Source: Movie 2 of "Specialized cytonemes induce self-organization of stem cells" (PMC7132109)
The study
Mouse embryonic stem cells (ESCs) and trophoblast stem cells (TSCs) sort and organise into embryo-like structures when mixed. The authors film single cells in culture to study how the two types interact, and test the part played by Wnt ligands, Wnt receptors and calcium signalling.

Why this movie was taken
It is one of a pair of example movies of an ESC near a TSC. The ESC expresses Ftractin-mRuby3, a reporter of F-actin (magenta); the TSC expresses eGFP throughout (green). The grey background appears to be transmitted light. Single panel; each frame is a maximum intensity projection of a confocal Z-stack. 48 frames; no clock is printed and the frame interval is not given. Scale bar 20 µm. The text cites this movie when describing TSCs pretreated for 24 h with IWP2, which blocks Wnt secretion, but the legend names no treatment, so this is likely but not certain.

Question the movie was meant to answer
How do the ESC and the TSC behave towards each other over time, in shape, position and contact?

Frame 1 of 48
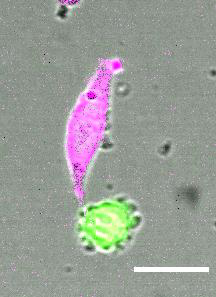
Two early-embryo lineages meet here as single cells: an ESC, standing for the epiblast, and a TSC, standing for the trophoblast that forms placenta. Mixed in bulk, the two sort into embryo-like structures, and this pair is meant to reveal how one cell reaches and holds another. In other work, ESCs extend thin actin-based protrusions to capture localised Wnt, and Wnt receptor and calcium signalling act at those protrusions (PMC8177892). If this TSC was treated with IWP2, which is likely but not certain, it would secrete little Wnt, and the test is whether the ESC still engages and keeps it.

At the start the ESC is spread and polarised, a spindle roughly 40 µm long. It tapers to a narrow process whose tip reaches the TSC margin, so the cells touch or nearly do; a projection cannot prove membrane contact. Its far end is blunter and carries a compact spot that is dark in transmitted light, perhaps a granule or an attached particle; Ftractin is displayed near saturation, so it cannot show whether actin is concentrated there. One frame cannot say which end leads. The TSC is compact, about 15 µm across, and ringed by rounded bulges that look like blebs, which suggests high cortical contractility and weak spreading. Recent plating, stress or early death could each explain that; its retained eGFP argues against a ruptured membrane.

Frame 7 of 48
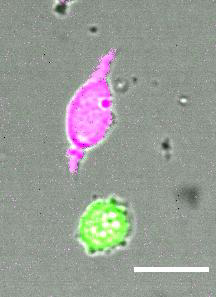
The ESC is probing the TSC but not holding it. Its TSC-facing process withdraws by about 5 µm, reaches the TSC margin again, then swings aside and shortens, leaving a gap of about 8 µm. The TSC barely shifts, so the separation comes from the ESC, and any adhesion was too weak or brief to tether them.

Both ESC poles extend and retract repeatedly, with no settled leading end. Midway the cell shortens to about 30 µm tip to tip before re-extending to about 40, which fits actin-driven protrusion alternating with actomyosin contraction. Late on, a blunt lobe bulges from the TSC-facing pole and then narrows. It could be a pressure-driven bleb or a broad lamellipodium; Ftractin fills it but is displayed too near saturation to show a cortical band. The dark spot at the far end is gone by the second frame, so it was no lasting part of that pole.

The TSC's blebs differ from frame to frame, some filled with eGFP, and become smaller, so its cortex is active and perhaps calming. In other cells a bleb grows and retracts within about 1–3 min (PMC4632591); if this pair was filmed every 10 min, as in the group's protocol (PMC8449058), each frame shows a fresh set. Poor engagement would fit low TSC Wnt, but one pair without a matched control cannot show that.

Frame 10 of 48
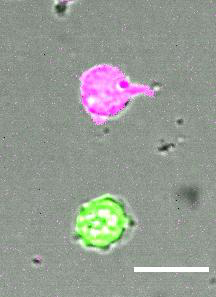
The ESC gives up its reach toward the TSC and moves away, so the gap widens from about 8 to 18 µm. Its TSC-facing process first shortens, then a broad lobe swells from the same pole and is drawn back to a stub by the next frame. The lobe could be a pressure-driven bleb or a brief lamellipodium; the reporter does not separate them. Meanwhile the opposite process withdraws and the body rounds to about 14 µm, so the bipolar axis collapses, probably through actomyosin contraction and loosened adhesion.

A new process about 7 µm long then points sideways, away from the TSC. It emerges beside a compact round body, dark in transmitted light, that has stayed in the cell throughout and is probably a granule, vesicle or engulfed particle; the link may be coincidental. Protrusion is therefore not locked onto the TSC, as expected if the ESC senses no strong local cue from it.

The TSC stays in place, round and unspread, with low surface bulges, and does not pursue.

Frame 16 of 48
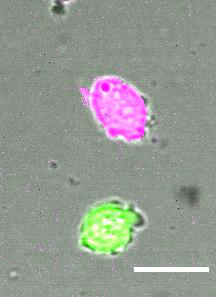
The ESC rebuilds a two-ended axis and shifts slightly back toward the TSC, but does not regain contact. Protrusions first appear at opposite poles, with two thin ones on the far side. The TSC-side process then widens and extends to roughly 11 µm, pointing obliquely past the TSC, and its tip meets a small particle that had lain still beside the cells since the start. By the next frame the particle has left that spot and dark specks sit along the ESC's flank, so the ESC probably pulled it in or knocked it loose. The body elongates as the far process withdraws, which fits front protrusion coupled to rear contraction. The extension then collapses into a blunt edge with small lobes, leaving a net shift of about 6 µm and a gap of about 16 µm.

This looks like repeated exploration rather than capture of the TSC. It fits a weak local cue, though the ESC may simply be too far away to touch the TSC. If the particle was drawn in, the process can still grip and pull.

The dark granule ends at the far pole while the largest process grows elsewhere, so its earlier link to a process was probably coincidental.

The TSC again forms large blebs, some eGFP-filled, so its cortex was not steadily calming; it remains contractile and essentially stationary.

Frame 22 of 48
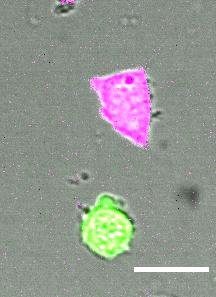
The ESC keeps exploring without committing to the TSC, and its strongest protrusions now point away from its neighbour. A small process at the TSC-side pole appears and is gone by the next frame. Thin processes then grow from both ends, and the one on the TSC side briefly narrows the gap from about 16 to 13 µm. The far end makes two fans in succession, from different corners. The second, about 9 µm wide on a narrow neck, is withdrawn within one frame. The reporter is dimmer in this fan than in the cell body, so it is more likely a thin, short-lived lamellipodium than a bleb.

The ESC ends three-cornered with nearly straight sides, as expected if the corners adhere and actomyosin tension pulls the edges taut; adhesions are not labelled. Its body barely moves, and the gap ends near 15 µm.

The TSC remains round and in place. Its newest eGFP-filled bulge faces the ESC, but blebs also form elsewhere, so this is probably not a directed response.

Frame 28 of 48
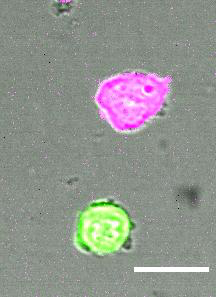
The ESC turns its protrusive activity back toward the TSC but again fails to reach it. Its three-cornered shape collapses within a frame or two, as expected if corner adhesions release under actomyosin tension. A small process then grows from the TSC-side pole, lengthens to about 5 µm and spreads into a dim fan about 8 µm wide. It lasts four frames, longer than the recent fans, but stops about 14 µm short of the TSC and is then withdrawn, leaving a smooth convex edge.

A rounded side knob stays for at least four frames before it is reabsorbed, probably too long for a single bleb if frames are about 10 min apart. Other processes form on the flanks and far side, so the activity is not exclusively TSC-directed. The ESC ends elongated across the line between the cells, with a gap of about 18 µm.

The TSC retracts its ESC-facing bleb at once and forms others around its margin, some again on the ESC side, which supports undirected blebbing; it remains round and in place. Another rounded Ftractin-positive cell appears about 12 µm beyond the TSC in one frame without visible contact, so the pair is not wholly isolated.

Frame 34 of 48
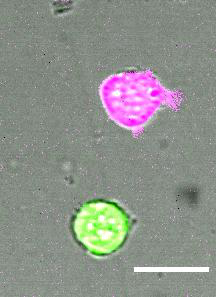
The ESC keeps sampling in turn around its perimeter, and nothing it extends toward the TSC lasts. Short processes appear on the far corners and flank, then a process about 4 µm long and 5 µm wide points directly at the TSC. It stops roughly 14 µm short and is gone by the next frame. After a lull, a larger fan about 6 µm long grows from the flank, with only a small nub facing the TSC. These brief, scattered protrusions fit actin assembly that no adhesion or local cue stabilises, though the TSC is simply out of reach. The new fan emerges beside the dark granule, reopening that possible link, but most others formed elsewhere.

The ESC body becomes more compact, from about 20 to 17 µm across, without closing the gap.

The TSC pushes out two large eGFP-filled blebs toward the ESC, which are gone by the next frame, blebs elsewhere, then becomes nearly smooth. Its cortex has probably relaxed or reattached to the membrane, perhaps only temporarily, given its earlier relapse.

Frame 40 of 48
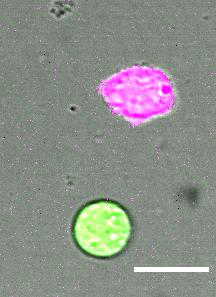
The ESC shifts its activity to an axis running sideways to the TSC and still makes no contact. The flank fan shrinks to a corner and the TSC-facing nub disappears within a frame. A process then grows from the opposite side with a small fan at its tip, stretching the cell to about 25 µm. It persists as a corner, with a nearly straight edge behind it, as expected if it adheres and actomyosin tension builds, before blunting. Only at the end does a nub 1–2 µm long face the TSC, about 20 µm away. The dark granule stays on the side away from the longest-lived process, further weakening their link.

The TSC's earlier smoothness was indeed temporary: a large eGFP-filled bleb forms away from the ESC, then smaller ones. Blebbing then stops abruptly, and for the last two frames the cell is a smooth, nearly round body of similar size. Mitotic rounding could explain this, since in other cells blebs are rarely seen in early mitosis (PMC7423972); so could reduced cortical contractility or declining viability, though the retained eGFP argues against gross membrane rupture.

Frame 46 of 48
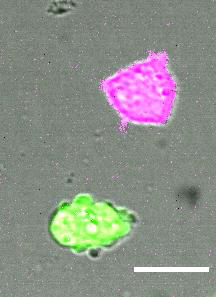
The TSC divides, which settles the earlier ambiguity: its smooth sphere was a cell rounded for mitosis, not a relaxing or dying one. By the next frame a furrow cuts across it, as expected from a contracting actomyosin ring, and one frame later two daughters 11–12 µm across are joined by a narrow neck, near the size expected from an even volume split.

One daughter then swings around the neck and a lobe appears beside it, perhaps a large bleb; in other cells, blebs at the poles release pressure during division (PMC7423972). The daughters draw back together and broaden their contact. One roughens with blebs while its sister is still a smooth sphere, and a frame later both bleb, so their surfaces leave the mitotic state slightly out of step, probably as the cortex remodels. Cadherin adhesion could drive the packing. Their boundary is finally unclear; close packing or overlap is likelier than furrow regression, but not proven.

The ESC meanwhile sends a thin, faint process about 5 µm long from its TSC-side corner, aimed past rather than at the daughters, and withdraws it within two frames. It then makes another that points more nearly at them, with a fan on its far side. Neither makes contact, and the scattered, opposed protrusions argue against a sustained response to the division.

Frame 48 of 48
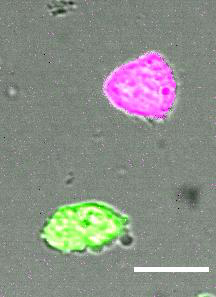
The ESC ends by withdrawing its protrusions, without having recaptured the TSC. Its thin TSC-facing process is gone by the next frame, the far-side fan shrinks to a point and then disappears, and the side corner blunts last. That leaves a rounded triangle about 19 µm across, roughly 24 µm from the nearest daughter, probably because unstabilised actin is withdrawn and cortical tension rounds the corners.

The TSC daughters stay packed together as an oval about 24 by 14 µm. Their large blebs, including an eGFP-poor one, come and go within a frame. The ESC-facing side then smooths, as expected if the cortex reattaches to the membrane after mitosis, though small blebs persist elsewhere. A notch on the opposite margin may mark their boundary, weakly favouring two cells over furrow regression.

Overall, the ESC touched or nearly touched early, let go, and then probed in many directions, matching the authors' non-reactive class of contact without pairing. This fits low TSC Wnt, but distance, chance and uncertain treatment prevent attribution from one pair.

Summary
An ESC explores with actin-rich protrusions that it extends, tests and withdraws. In other work, such protrusions capture Wnt sources and pairing follows (PMC8449058). Here the spindle-shaped ESC reaches the TSC margin in frame 1, retracts and reaches it again in frame 3, then lets go by frame 5. By frame 10 it has collapsed its long axis, rounded up and widened the gap to about 18 µm, probably through actomyosin contraction and loosened adhesion. It moves partly back by frame 16, then extends short-lived processes and fans in many directions until frame 46, some toward the TSC but none regaining contact. It ends as a rounded triangle about 24 µm away.

The TSC never spreads or pursues. It blebs through frames 1–38 with no clear bias toward the ESC, is smooth in frames 39–40 and divides at about frames 41–42. Its daughters then pack together and bleb again. The smooth sphere was therefore mitotic rounding, and the TSC was alive and cycling. The group's protocol images every 10 min (PMC8449058); if that holds here, the movie spans about 8 h and most blebs and fans come and go between frames.

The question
The movie answers the descriptive question clearly for this pair, which the authors class as non-reactive: contact without pairing. The ESC touches or nearly touches the TSC (frames 1–4), releases it, moves away (frames 5–10) and never regains contact. Its shape changes from a long spindle to a compact, repeatedly reshaped body, with protrusions facing the TSC (frames 24–27, 31, 46) and other directions. The TSC stays round and in place until it divides, so the ESC accounts for most of the separation. In the companion reactive pair (Movie 1), the ESC keeps its spindle shape, holds the TSC from about frame 8 and draws it onto its body, although that TSC blebs too. Blebbing alone therefore does not prevent pairing.

The movie answers the mechanism only partly. Failed engagement fits low TSC Wnt: in the group's protocol most contacts with IWP2-treated TSCs are not expected to lead to pairing (PMC8449058). But treatment is uncertain in both movies, Wnt and calcium are not reported, Ftractin is displayed too near saturation to map actin inside the cell, and contact is unproven in projection.

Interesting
1. The TSC stops blebbing abruptly before dividing and resumes afterwards, one daughter before the other (frames 38–45). The cortex may become more uniform and better attached to the membrane at mitosis; in other cells ERM linkers are activated then and blebs are rare early on (PMC7423972). The sequence is clear, the mechanism a guess. Film TSCs with myosin, phospho-ERM and chromatin reporters, and inhibit ROCK.

2. The ESC's bipolar axis collapses soon after it loses the TSC (frames 5–10). Contact may help sustain polarity, or spontaneous contraction may have caused the detachment. I have low confidence in either, because the ESC also shortened during frames 1–4, and a lone wild-type ESC in Movie 4 stays bipolar, with active processes at both ends, over five minutes. Compare solitary ESCs for hours, detach pairs by micromanipulation, and offer Wnt-coated or inert beads.

3. The ESC's longest late process meets a particle that had lain still for 14 frames; by frame 15 it has left that spot and specks sit on the ESC's flank. The ESC may have pulled it in, so failure to hold the TSC need not mean a process that cannot grip, though it may only have knocked the particle loose. The compact round body inside the ESC, dark in transmitted light throughout, could be an engulfed particle, granule or vesicle; it does not reliably predict protrusion. Offer inert labelled beads and stain for lysosomes and lipid.

